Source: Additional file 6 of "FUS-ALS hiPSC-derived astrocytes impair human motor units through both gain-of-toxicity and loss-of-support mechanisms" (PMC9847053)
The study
The authors turn induced pluripotent stem cells from ALS patients with FUS mutations (R521H or P525L) into astrocytes, compare them with gene-corrected control lines (R521R, P525P), and test how the astrocytes affect human motor neurons and their contacts with muscle cells.

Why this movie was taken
It is part of the basic functional check of the astrocytes, with one movie per line. This one shows the R521H line (heterozygous mutation, adult-onset patient), astrocytes cultured alone, at week 6 of maturation. Cells are loaded with the calcium dye Fluo-4 AM (green, brighter when calcium rises). No stimulus is described; the recordings are of spontaneous fluorescence. Single panel, confocal, 10X objective. The methods give 90 s per recording; with 78 frames this would be about 1.2 s per frame if the file covers it all. No clock or scale bar is visible in the frames seen.

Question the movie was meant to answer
Does calcium change over time in unstimulated R521H astrocytes, and if so, in which cells, how strongly and how often?

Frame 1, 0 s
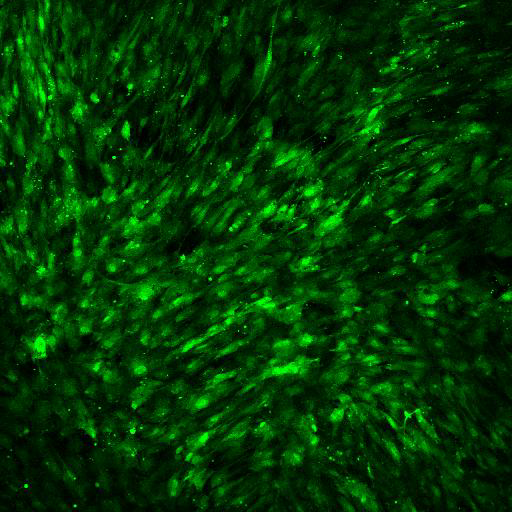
These human R521H FUS astrocytes, grown without neurons, form a crowded sheet of mostly elongated cells lying side by side in sweeping, aligned streams, with a few thin, long-processed or branched cells among them. At rest, an astrocyte keeps cytosolic calcium near 100 nM by pumping it into the endoplasmic reticulum and out across the plasma membrane. From other work, spontaneous rises come largely from IP3 receptors releasing the reticulum's store, often after ATP or another transmitter activates Gq-coupled receptors, with some entry through membrane channels. A rise typically lasts seconds to tens of seconds, and can pass to neighbours through gap junctions or released ATP. With no stimulus described, the recording asks whether these mutant cells generate such signals by themselves.

Fluo-4 is retained in cells across the whole sheet, which suggests that most are alive with working esterases and intact membranes. Its signal is uneven: most somata are dim to moderate, while scattered cells, including one near the left edge and several in the central streams, are much brighter. Those may be caught mid-transient, but heavier dye loading, thicker somata or chronically raised calcium would look the same. Only a later rise or fall within the same cell can separate these.

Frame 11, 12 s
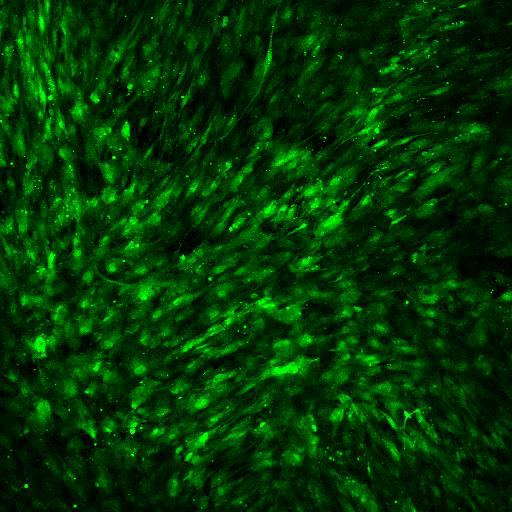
Several astrocytes raise their calcium without any stimulus, in two separated places. Just above the brightest central cell, a soma nearly triples its Fluo-4 signal between about 4 and 8 s, and a slender cell in the stream beyond it doubles by 9 s. Near the left edge, below the persistently bright cell, a broad soma almost lost in the background starts to rise at about 6 s, has more than tripled by 12 s and is still climbing. These whole-soma rises over several seconds fit store release, in which IP3 receptors recruit one another through calcium-induced release faster than the pumps clear the ion. Calcium entry could look the same, and this recording cannot identify the source.

The left-edge cell is not alone. A dim cell just inward of it is half-way up by 6 s, before it, and others further along the lower left rise at about 2 to 6 s. The left side is therefore active as a neighbourhood, but the order does not run outward from one starter cell, so it does not look like a single spreading wave.

The brightest left-edge and central cells barely change, which makes heavy dye loading, thickness or sustained calcium more likely there than a brief transient.

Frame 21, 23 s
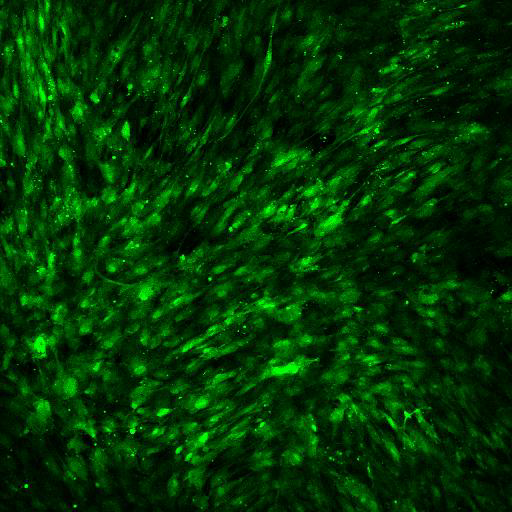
The left-edge astrocyte now passes its peak. Its soma is brightest at about 14 to 15 s and then dims slowly, still far above its starting level at 23 s. A rise within about 8 s followed by a slower fall marks a true calcium transient. Clearance is probably by SERCA returning the ion to the reticulum and plasma-membrane pumps and exchangers exporting it.

More of the lower-left neighbourhood joins in. The adjacent broad soma, toward the centre of the sheet, climbs from about 9 to 10 s, peaks near 20 s at more than twice its start and stays high. Dim cells below the pair reach half-height at about 13, 16 and 18 s, and compact somata further inward at about 14 to 15 s. By 23 s this corner of the sheet is about a quarter brighter than at the start. ATP or gap-junction coupling could explain such crowding in time. The order across the whole neighbourhood is nevertheless mixed, with some far cells leading near ones, so one advancing wave is not shown.

The two early central responders are already fading, as are several somata in the upper and right parts of the sheet, while the brightest central cell stays steady.

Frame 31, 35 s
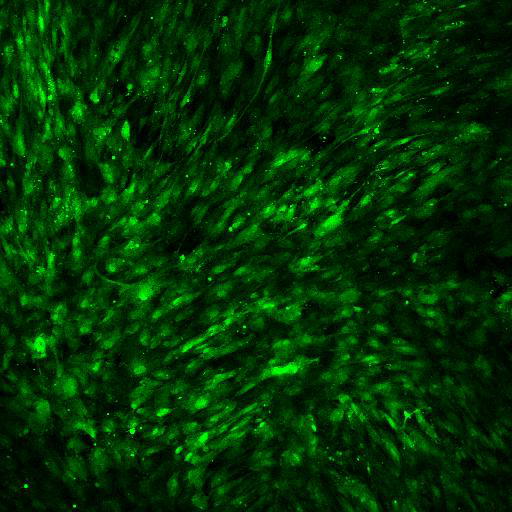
Astrocytes elsewhere now start up. A soma in the upper part of the sheet, beside the thin, long-processed cell, begins to rise at about 22 s and is near its peak by 35 s, while its immediate neighbours rise little or not at all. A dim cell in the right half doubles at about 33 s. Both lie far from the left-edge pair, with no advancing front between them, so this activity probably began within each cell or from a local ATP signal.

The first left-edge responder continues to lose signal and has given up roughly a third of its rise by 35 s, while its inward neighbour remains well raised about 25 s after it began to brighten. Such slow recovery suggests that continued IP3-driven release or store-operated entry is partly balancing SERCA and plasma-membrane export, although slow clearance alone would look similar. Other somata near the left edge fade, perhaps recovering from earlier rises.

The brightest central cell holds steady, but the central and right streams keep sinking while the lower left stays above its starting level. Small bright specks in the sheet hardly dim, so bleaching or focus drift cannot account for most of this uneven fall. Gradual calcium recovery in many cells, or slow loss of cytosolic dye, fits better.

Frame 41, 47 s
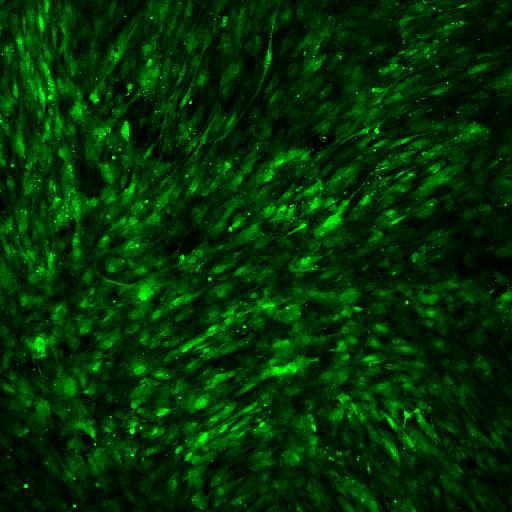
The upper astrocyte beside the thin, long-processed cell passes into the falling phase of its transient. Its soma peaks near 34 s and has lost about half its rise by 47 s, while the thin cell barely changes. It halves about 13 s after its peak, against nearly 30 s for the first left-edge responder, so it clears calcium faster. The left-edge pair is dimmer too, but its inward member is still well raised more than 30 s after it began. Cells probably differ in how long IP3-driven release or calcium entry continues against SERCA and plasma-membrane export.

The larger events are new rises. A soma at the lower end of the curved bright band in the upper centre doubles between about 39 and 47 s. A compact soma in the upper left brightens by more than half from about 42 s, and an elongated cell in the far upper right doubles over the same seconds. In the lower centre, a soma that had been dimming since the start turns round at about 43 s and climbs steeply, which a shift in focus of the whole sheet would not produce. No front crosses the cells between these sites, which again favours local or cell-autonomous triggering.

The brightest left-edge soma has begun to dim, while the brightest central cell stays steady.

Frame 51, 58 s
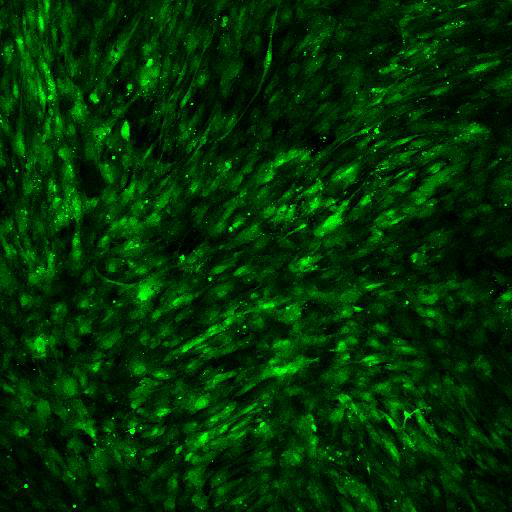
Astrocyte signalling becomes locally denser around the brightest central cell and to its right, where several cells raise calcium within about 10 s of each other. A small cell just to its right leads, half-way up by about 47 s. A slender cell lower down begins at about 46 to 49 s, and the broad soma above the brightest cell begins at about 49 s; both reach half-height near 55 s and are still rising at 58 s. Two somata further right follow abruptly at about 55 to 58 s, the first more than doubling. Beside the slender cell, a broad soma does the reverse and dips slightly, probably as SERCA and plasma-membrane export outpace release.

This loose order could reflect locally released ATP or gap-junction coupling. Many cells between the responders stay unchanged, however, so chance overlap of independent store release remains possible, and no continuous wave is visible.

Far away, somata in the upper left and upper right continue to brighten. The brightest central cell holds steady, supporting the view that its high Fluo-4 signal is not a brief transient. The left side of the sheet, active first, is now sinking below its starting level, and its brightest soma has lost about a quarter of its signal.

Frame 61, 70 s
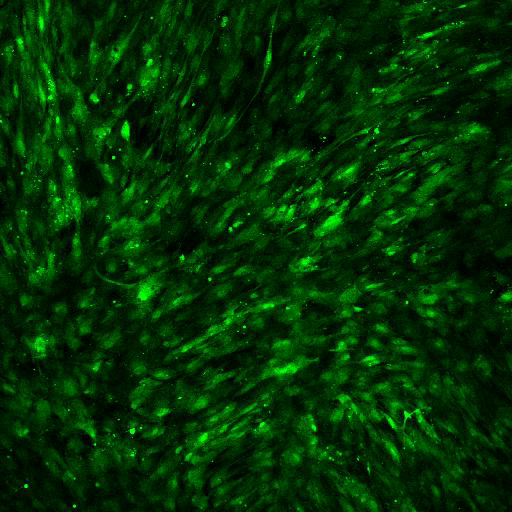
Astrocytes keep starting up at separate sites as others recover. A soma in the upper centre, just right of the long, thin cell, doubles at about 60 to 64 s. Another, below and to the right of the brightest central cell, more than doubles at the same time, and so does an elongated cell in the upper right, which brightens along its length and peaks near 68 s. A slender cell in the upper left joins more gradually from about 62 s. The sites lie far apart with quiet cells between them, so a single spreading wave is unlikely. Local ATP release or spontaneous IP3-receptor opening remains plausible.

Within the central group, the slender lower cell and the broad soma above the brightest cell reach their peaks at about 63 s and have only begun to decline, while the abrupt responder further right has already lost part of its rise. The broad soma that dipped earlier recovers. Their staggered timing fits separate calcium clearance, probably by SERCA and plasma-membrane export.

Across the left and lower left, many somata fade together, and the left edge is now about a third dimmer than at the start. The brightest central cell remains steady and small specks in the sheet barely dim, so this regional fall cannot simply be bleaching.

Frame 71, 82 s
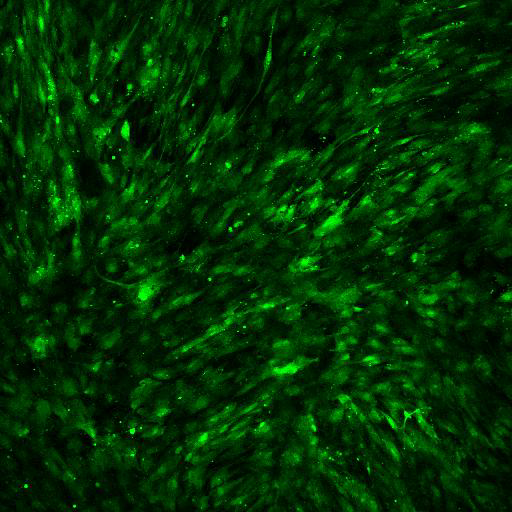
Activity passes from one small set of astrocytes to another. The elongated upper-right cell has lost about a third of its rise by 82 s, the soma right of the long, thin cell about a quarter, and the soma just above the brightest central cell about a third, gradually. These separate partial recoveries fit SERCA and plasma-membrane export overtaking release.

New rises replace them, mostly in the right half. A small cell in the upper right doubles within a few seconds at about 78 s, two cells near the right edge double between about 72 and 82 s, and a broad soma below the central group climbs steeply from about 76 s. Two neighbouring cells below the long, thin cell also brighten, one peaking at about 79 s and the other still climbing, and the slender upper-left cell peaks near 76 s. Such close pairs could share ATP or gap-junction signals, but quiet cells separate the sites and no wave crosses the sheet.

The already bright soma in the lower centre, which had been sagging, rises again by about a quarter, peaks near 77 s and is starting down by 82 s. A high resting Fluo-4 signal therefore does not exclude transients.

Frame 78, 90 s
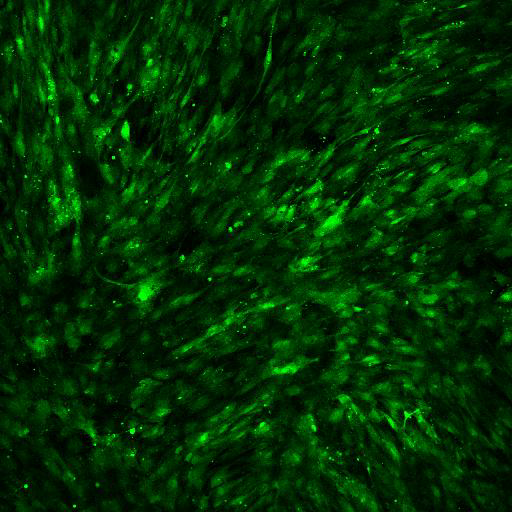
The astrocytes stay asynchronously active to the end, and the clearest new signalling is a small cluster near the right edge. A broad cell region there is already raised at 82 s. The compact soma at its outer end and the rounded soma beyond brighten at about 84 to 86 s, each to more than double, and remain raised at 90 s, while a smaller soma below rises too. This outward order suggests short-range signalling through ATP or gap junctions, though independent store release in neighbours could look similar, and nothing spreads across the sheet. Further rises begin in the right-centre and below the long, thin cell and are unfinished when the recording stops.

The bright lower-centre soma that peaked near 77 s now fades, supporting a transient on top of its high resting signal. The slender upper-left cell also dims, probably as SERCA and plasma-membrane export overtake release.

Over 90 s, these unstimulated R521H astrocytes therefore show scattered but frequent transients, many of which raise Fluo-4 by half to more than double, rise in roughly 5 to 15 s and decay over tens of seconds. Activity is locally clustered: the left side was busiest early and has faded, while the right edge ends brighter. Clear repeat firing is rare, so per-cell frequency remains uncertain, and this movie alone cannot reveal an effect of the FUS mutation.

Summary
Astrocytes keep resting cytosolic calcium low by pumping it into the endoplasmic reticulum and out of the cell. From other work, somatic rises come mainly from IP3-receptor release, chiefly type 2 [PMC10341520], with some entry across the plasma membrane. Fluo-4 reports the rise but not its source. Here, unstimulated R521H astrocytes signalled in scattered, slow, whole-soma transients. A soma above the brightest central cell nearly tripled by 8 s. A left-edge cell rose from about 6 s, peaked near 15 s and declined slowly; its neighbour rose from about 9 s and was still raised at 47 s, within an active lower-left neighbourhood. A cell beside the thin, long-processed one peaked near 34 s and was half recovered by 47 s. Several upper and lower-centre cells rose at 39–49 s, a central group at 46–58 s, separate upper, central and upper-right cells at 60–64 s, a pair below the long, thin cell and several right-half cells at 72–82 s, and a right-edge cluster at about 82–86 s. No wave crossed the sheet, although neighbours often rose close together.

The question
The movie largely answers yes. Fluo-4 signal changes strongly without a stimulus. About 100 sites rise by at least half within 12 s, and about 30 of them at least double; that is very roughly one in five of the somata that can be resolved. Responders occur across the sheet, with the lower left busiest early and the right half busiest late. Strength is only relative, because dye loading varies and the display is not calibrated. Frequency is not settled: half-decay often takes 20–40 s, many transients are unfinished at 90 s, and only a handful of cells rise twice. By the same measure, one field of the corrected R521R line shows about 27 such sites. Spontaneous transients therefore occur without the mutation too, and one field per line cannot show a FUS effect.

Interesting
1. Recovery differs between cells: the upper cell halves about 13 s after its peak, while the first left-edge responder needs nearly 30 s and its neighbour about 35 s. This could mean prolonged release or entry, or weak SERCA clearance. Moderately sure. Test with a ratiometric dye, store-operated-entry blockers and partial SERCA inhibition.

2. Many somata bright at 0 s fade by 23 s, and the bright left-edge soma loses nearly half its signal by 90 s. The left edge as a whole sinks to about 60% of its start, while the brightest central cell is steady, small specks dim by less than 10% and the right edge ends up brighter. Bleaching or a focus shift alone does not explain this. Cells may be recovering from activity evoked by handling or light; dye loss could contribute. Moderate confidence that the fall is mostly cytosolic, low for the cause. Test with a dark rest, lower laser power and a calcium-insensitive co-dye.

3. Close neighbours start nearer in time than chance predicts: onsets of nearby sites differ by about 15 s at the median, against about 27 s when the times are shuffled. This may be short-range ATP or gap-junction signalling; in cultured astrocytes touched with a pipette, waves spread nearby through gap junctions and further by ATP [PMC5640625], and other stem-cell-derived human astrocytes often pass spontaneous signals to adjacent cells [PMC8834281]. A slow shift in local conditions could give the same clustering, and the lower-left cells did not light up in outward order. Moderate confidence in the clustering, low in its cause. Test with apyrase, P2Y antagonists or carbenoxolone.

